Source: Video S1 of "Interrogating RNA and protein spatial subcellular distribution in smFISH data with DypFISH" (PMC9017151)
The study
The authors develop image-analysis tools to measure where mRNAs and proteins lie inside single cells. As an application they study Arhgdia mRNA, which encodes RhoGDIα, a regulator of Rho GTPases, and deplete PRRC2C, a candidate protein partner of this mRNA.

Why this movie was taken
It is one of a pair comparing control and PRRC2C-depleted human umbilical vein endothelial cells (HUVECs). Cells were transfected with siRNA (here most likely non-targeting control), grown as a monolayer and scratched with a 200 µl pipette tip. Live phase contrast, single panel, no fluorescent marker; the greys are not a molecular signal. Images every 10 min for 16 h (97 frames). In the first frame the monolayer is at the top and the cleared area below. No scale bar or clock is visible in the frames seen.

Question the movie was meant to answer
How do the cells at and behind the wound edge behave over 16 h under this siRNA condition?

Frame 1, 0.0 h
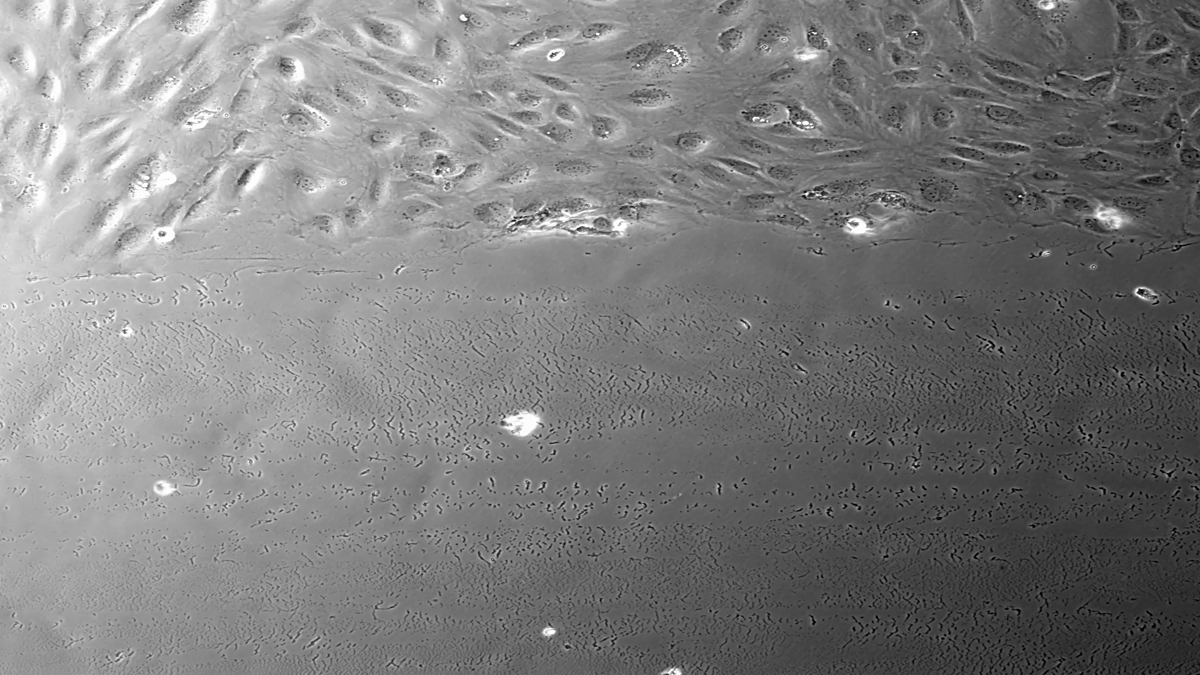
These are human umbilical vein endothelial cells, which normally line a vessel as a single sheet held together by VE-cadherin junctions and anchored to matrix by integrins. Scratching removes neighbours from one side of the sheet. In endothelium generally, edge cells respond by polarising: Rac and Cdc42 drive actin-rich lamellipodia into the gap, Rho-driven contraction pulls the cell body along, and junctions pass the pull to cells behind. RhoGDIα, encoded by Arhgdia mRNA, holds Rho GTPases inactive in the cytosol, so the study asks whether losing PRRC2C, a candidate partner of that mRNA, disturbs this migration. This movie most likely shows the control response.

At the start, the sheet is wounded but has not visibly advanced. Spread, flattened cells with oval nuclei and granular perinuclear cytoplasm lie close together up to the margin. Many are elongated, lying roughly along the wound in much of the sheet but obliquely to it at one end, so the front rows share no common orientation toward the gap. Thin cytoplasm may extend beyond the first nuclei, but I see no clear ruffling lamellipodia. Bright, rounded or crumpled cells along the margin were probably damaged by the tip. The gap holds no spread cells, only scored or residue-covered substrate that migrating cells must cross.

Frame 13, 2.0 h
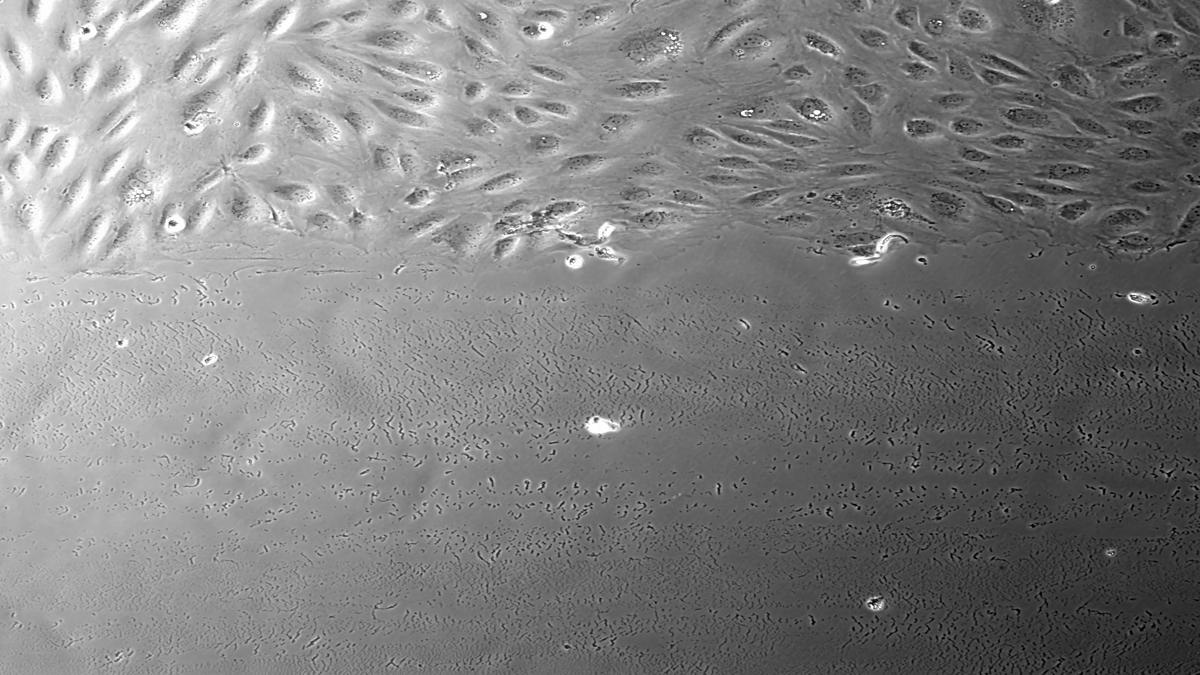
The endothelial sheet is beginning to mobilise, but unevenly and with only a small net advance. Beside the crumpled cells near the middle of the margin, a broad granular cell spreads toward the gap from about 1 h, and its nucleus follows by less than a nuclear length. A neighbour's body emerges from beneath the debris by 2 h. This looks like protrusion and new adhesion followed by translocation of the cell body, probably Rac-driven extension coupled to Rho-dependent contraction.

A short distance along the edge, cells pull into compact, pointed shapes without net nuclear advance, so contraction there probably outweighs protrusion, or adhesion to the substrate is weaker. Behind the front, cells shift and reorient within a still nearly continuous sheet, and many remain parallel to the wound, suggesting that shared forward polarity is not yet established. The bright damaged material loosens at the margin, and clumps in the gap drift passively; no cell has colonised it.

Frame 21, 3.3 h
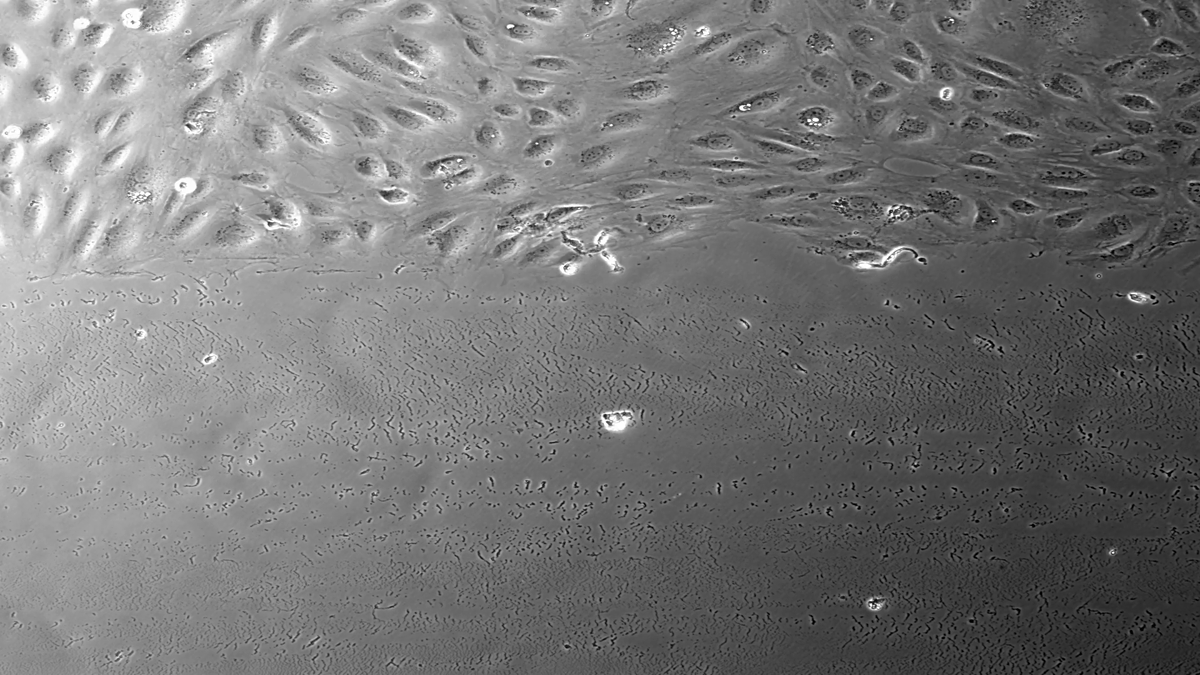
The endothelial sheet is still rearranging more than it is advancing: front nuclei move little toward the gap, and the cleared substrate remains uncolonised. Some of the compact, pointed edge cells lose their spiky outline by about 2.5 h and look rounder and flatter, so their contraction was at least partly transient. Just behind them, another cell tightens into a dark, pointed body from about 2.2 h and shifts sideways along the wound, showing that local motility is not yet directed forward.

From about 2.2–2.7 h, smooth, sharply bordered patches develop between cells a few rows behind the margin, and they are still open at 3.3 h. These are probably small openings where contracting neighbours pull on VE-cadherin junctions faster than cells can spread to fill them, although a very thin lamella could look similar in phase contrast. Near the crumpled material, the broad triangular cell keeps its spread front with fine processes ahead, but its nucleus barely follows, suggesting that protrusion is not yet translating efficiently into cell-body movement.

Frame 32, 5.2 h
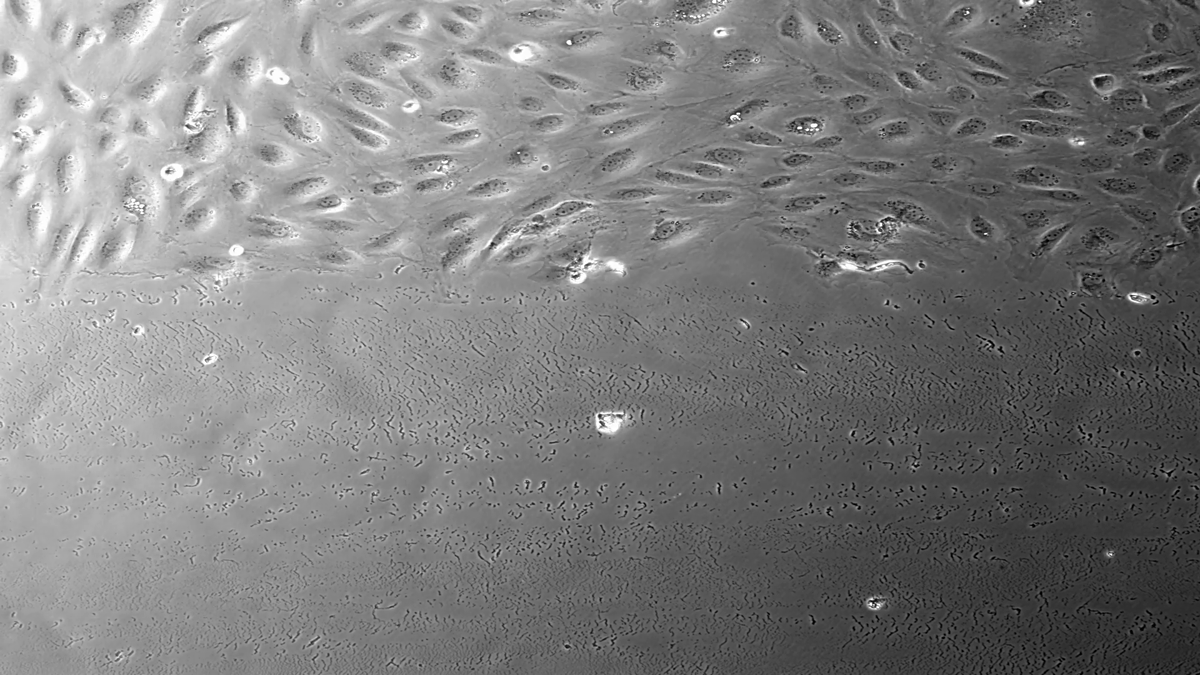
The front cells are now beginning to move their bodies onto the wounded substrate, though only at separate points. On the side where cells lie obliquely to the wound, one edge cell's nucleus moves steadily toward the gap by roughly a nuclear length. By 4.8–5.2 h its granular, irregular leading cytoplasm crosses the old margin. Another front cell, beside the crumpled material, pushes out a thin lamella with fine processes while its body follows less. At the far end, a granular edge cell with a visible nucleus pulls clear of its neighbours from about 4.2 h, carries that nucleus forward by about a nuclear length, and is compact and dark by 5.2 h. These cells are probably coupling Rac-driven protrusion to new integrin adhesions, and the far-end cell's compaction fits actomyosin contraction as its rear comes away, but most of the edge still lags.

Behind them, cells shift and spread across the clear patch seen at 3.3 h, which closes by about 4.0 h, favouring a transient opening over lasting loss of cohesion. Many nuclei there remain elongated along the wound, so collective forward polarity is still weak.

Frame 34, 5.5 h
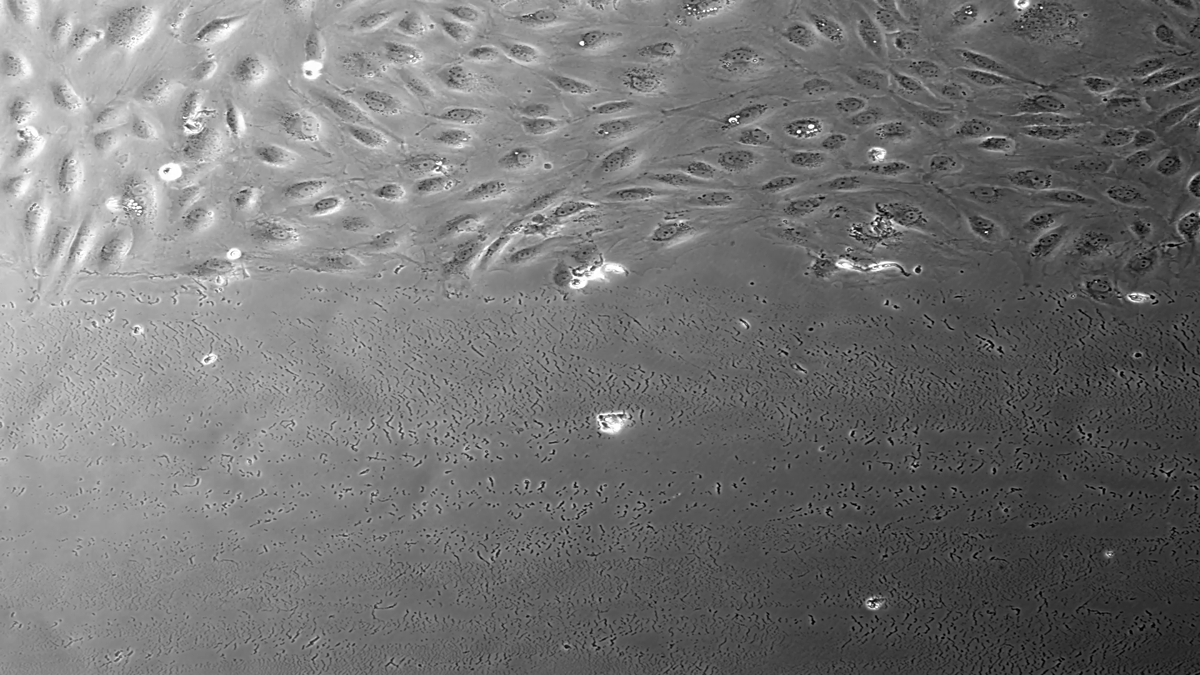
The front is still advancing cell by cell, and the clearest change is at the far end. The granular cell that had pulled ahead of its neighbours respreads over these 20 minutes: its dark, compact outline broadens, and its oval nucleus with dark nucleoli becomes distinct again within a thin cytoplasmic skirt. After contracting as it left the edge, it is probably rebuilding adhesion on the wounded substrate through Rac-driven protrusion and new integrin contacts, with only a small further shift of its body.

Beside the crumpled material near the middle, a rounded, granular cell body becomes clearer at the margin. It is probably working free of the debris, though movement of the debris could also have exposed it. The rest of the edge barely advances, while nuclei behind it shift slightly and stay largely parallel to the wound. A bright rounded body appears in the sheet by 5.3 h; mitotic rounding and a loose cell lying on top cannot yet be distinguished.

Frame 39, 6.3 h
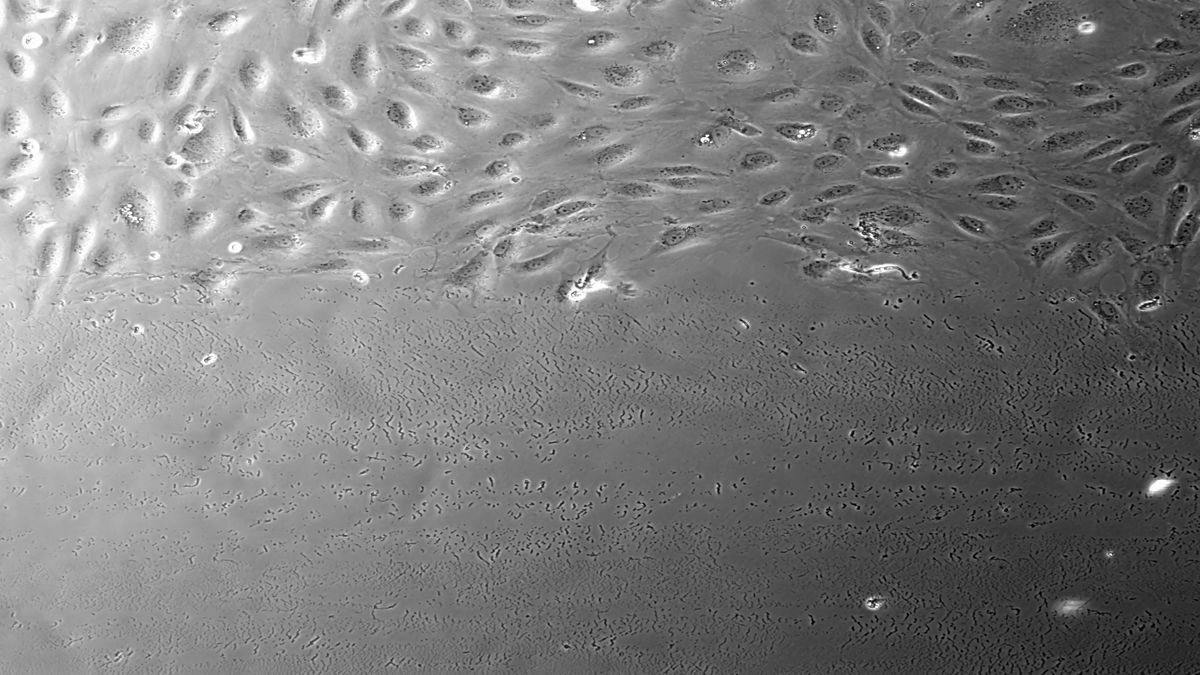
Front cells are gaining traction individually, and the far end makes the clearest advance. There, the cell that had flattened by 5.5 h stretches toward the gap: from about 5.8 h it carries a long, pointed leading process, and its body follows by nearly a nuclear length onto the scored substrate. A second cell's nucleus moves up behind it, so the lead cell may be pulling on a neighbour or simply freeing space.

Near the middle, the rounded cell beside the crumpled material elongates, its trailing process stretching back to the sheet, which supports its being a live, adhering cell. Next to it, a slender cell shortens and spreads a thin fan toward the wound by 6.2–6.3 h, while a slit opens beside it. This is probably Rho-driven contraction with Rac-driven spreading, locally straining contacts.

A few rows back, several nuclei turn from lying along the wound to point around a shared clear patch, reflecting local reorientation rather than common forward polarity. Bright bodies over the sheet shift abruptly without visible daughter pairs, favouring loose cells over mitosis.

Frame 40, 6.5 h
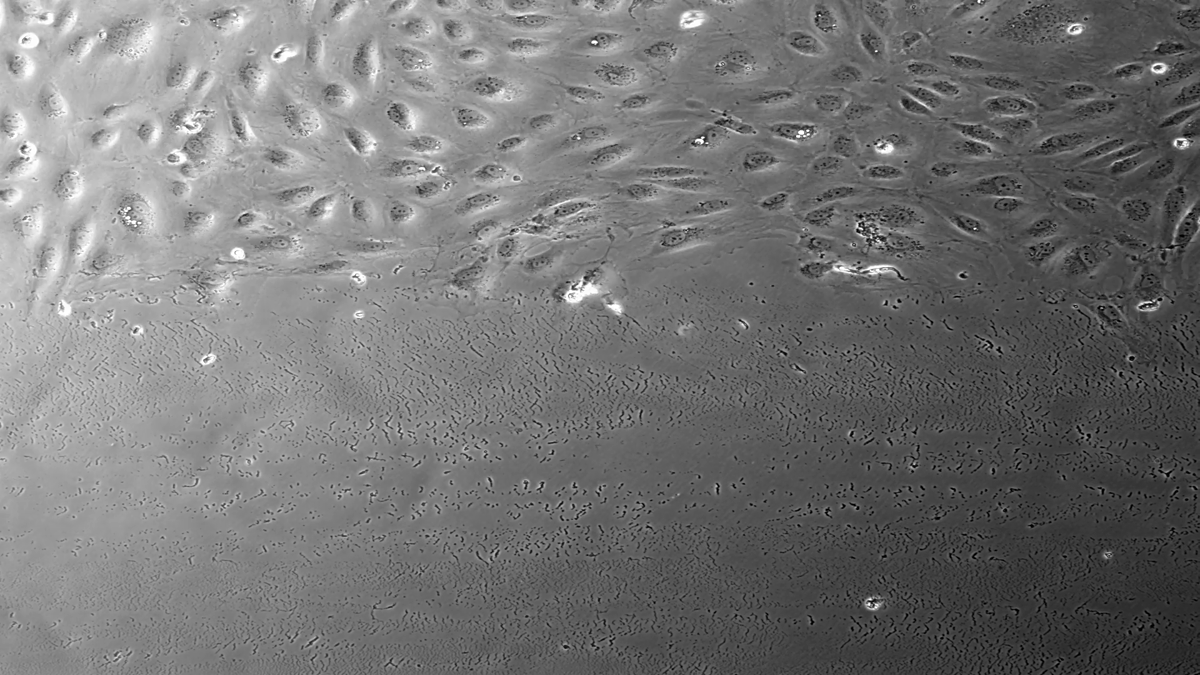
The endothelial front consolidates rather than making a new collective advance in these 10 minutes. At the far end, the lead cell keeps its foothold on the scored substrate. Its body narrows slightly between a pointed rear and a leading process that reaches no clearly greater distance, while its nucleus barely moves. Adhesions at both ends are probably holding the cell under actomyosin tension, with rear release limiting translocation. The small rounded opening behind it, beside the follower's nucleus, shrinks slightly but persists, suggesting that spreading neighbours are beginning to cover it.

Near the middle, the cell body beside the crumpled material becomes more compact and its broad link back to the sheet thins to a fine strand. This fits contraction and partial rear retraction, although shifting debris obscures its outline. Farther back, nuclei change little. The two blurred bodies over the gap vanish without leaving spread cells, so they were probably floating cells or debris, not colonisers.

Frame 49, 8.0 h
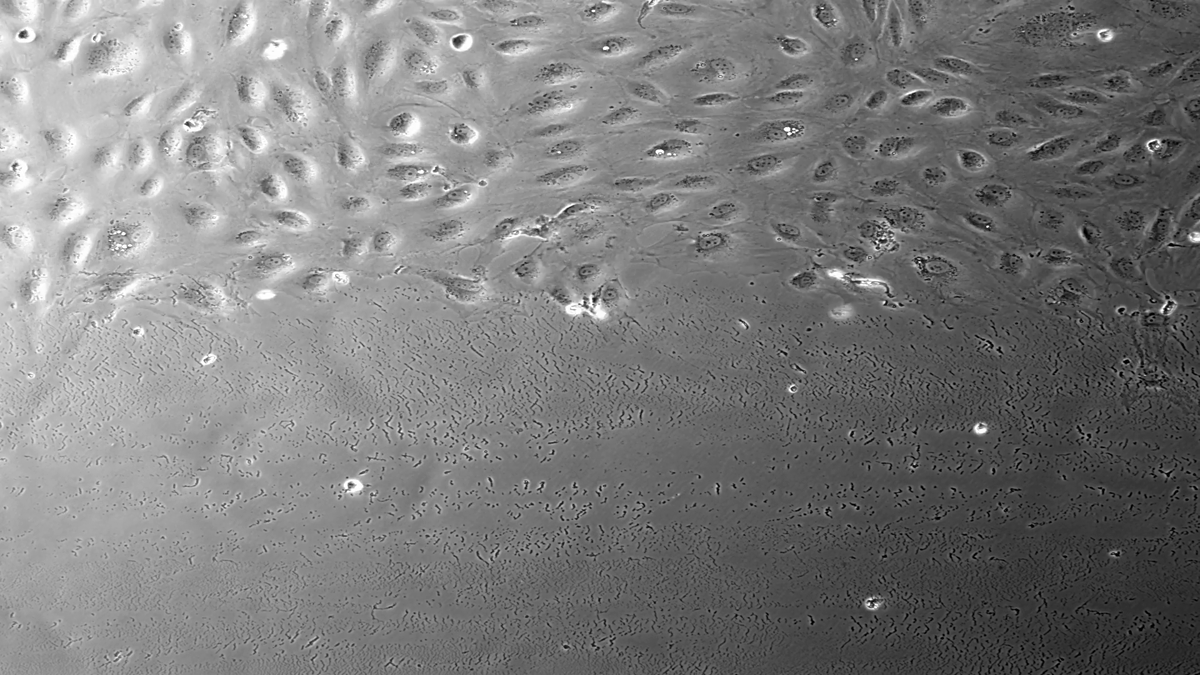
The endothelial front is now moving more cell bodies into the wound, but advance remains strongly uneven. At the far end, the lead cell travels steadily between about 6.5 and 7.8 h, carrying its nucleus roughly two nuclear lengths farther onto the scored substrate and also sideways along the wound. By 8.0 h its dark body remains linked by long, thin trailing processes to the cell behind, suggesting that rear adhesions or junctions release slowly. That follower's nucleus also crosses the old margin by more than a nuclear length, so the pair advances in file.

Beside the crumpled material, a cell with a clear oval nucleus emerges by 7.3–7.5 h and reaches the margin by 8.0 h. Its neighbour loses its broad fan and stretches along the wound without comparable advance, while a sharply bordered clear patch opens behind them, probably as diverging traction strains contacts. Farther along, nuclei from the next row approach the edge.

Within the sheet, one cell compacts at 7.0 h and flattens by 7.7–8.0 h, indicating transient contraction. Two others remain rounded without visible daughters; early mitosis or contraction could explain this.

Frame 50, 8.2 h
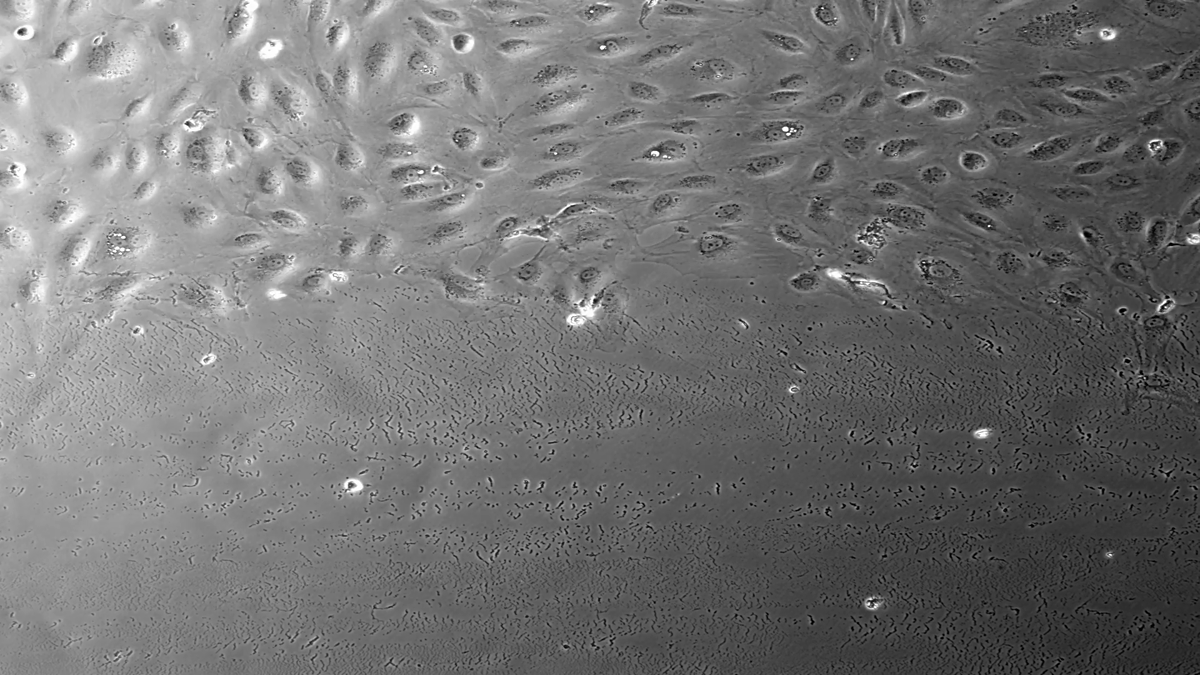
The wound edge changes mainly by reshaping individual cells, with little net advance in these 10 minutes. At the far end, the lead cell broadens its front into a thin, curved lamella on the scored substrate, while its nucleus creeps forward by only a fraction of its length. Its trailing processes persist, so protrusion is outpacing rear release. The follower's nucleus also shifts slightly toward the gap, and a cell behind it becomes more pointed in that direction, consistent with pull passing along the file, though independent polarisation is possible.

Near the middle, the cell that had stretched along the wound loses its long process and becomes compact, probably as rear adhesions detach under actomyosin contraction. The clear patch beside it stays open. At the crumpled material, a cell seems to spread a thin skirt toward the wound, although shifting debris obscures it.

Within the sheet, one rounded cell flattens without visible daughters, favouring transient contraction over mitosis. Another, closer to the far end, rounds up with a bright halo; early mitosis is possible.

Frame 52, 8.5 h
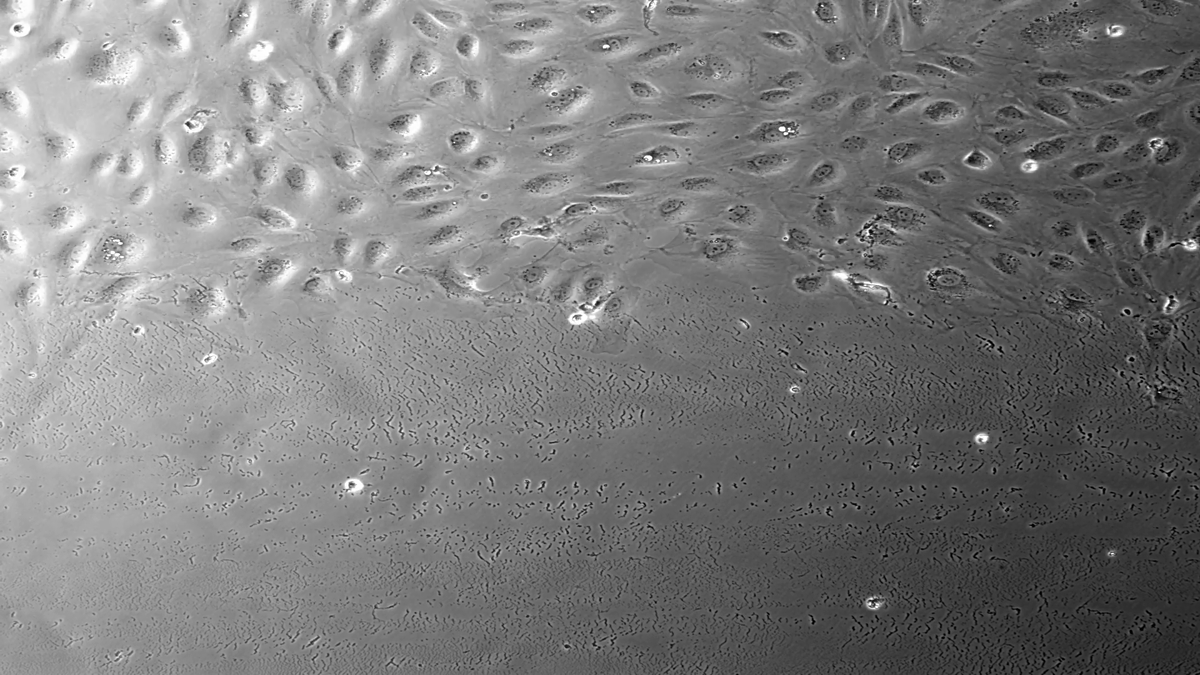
The leading cells alternate between extension and retraction, so the front gains only a little ground. At the far end, the lead cell keeps its foothold and creeps farther onto the scored substrate, but the broad, curved lamella seen at 8.2–8.3 h draws in by 8.5 h. Its long trailing processes shorten or fade as the body compacts, suggesting that rear adhesions are finally releasing under actomyosin contraction. The follower's nucleus also edges forward, mainly by 8.3 h, so the file advances together, whether by shared pull or independently.

At the crumpled material, a thin lamella becomes visible beyond the debris by 8.3 h and persists, supporting the earlier skirt. Several nuclei now gather behind it, and the clear patch nearby looks less open, probably as neighbours spread into it.

Within the sheet, the cell that had rounded by 8.2 h becomes angular and pointed without visible daughters, which now favours contraction over mitosis. Most nuclei deeper in the sheet keep their orientation.

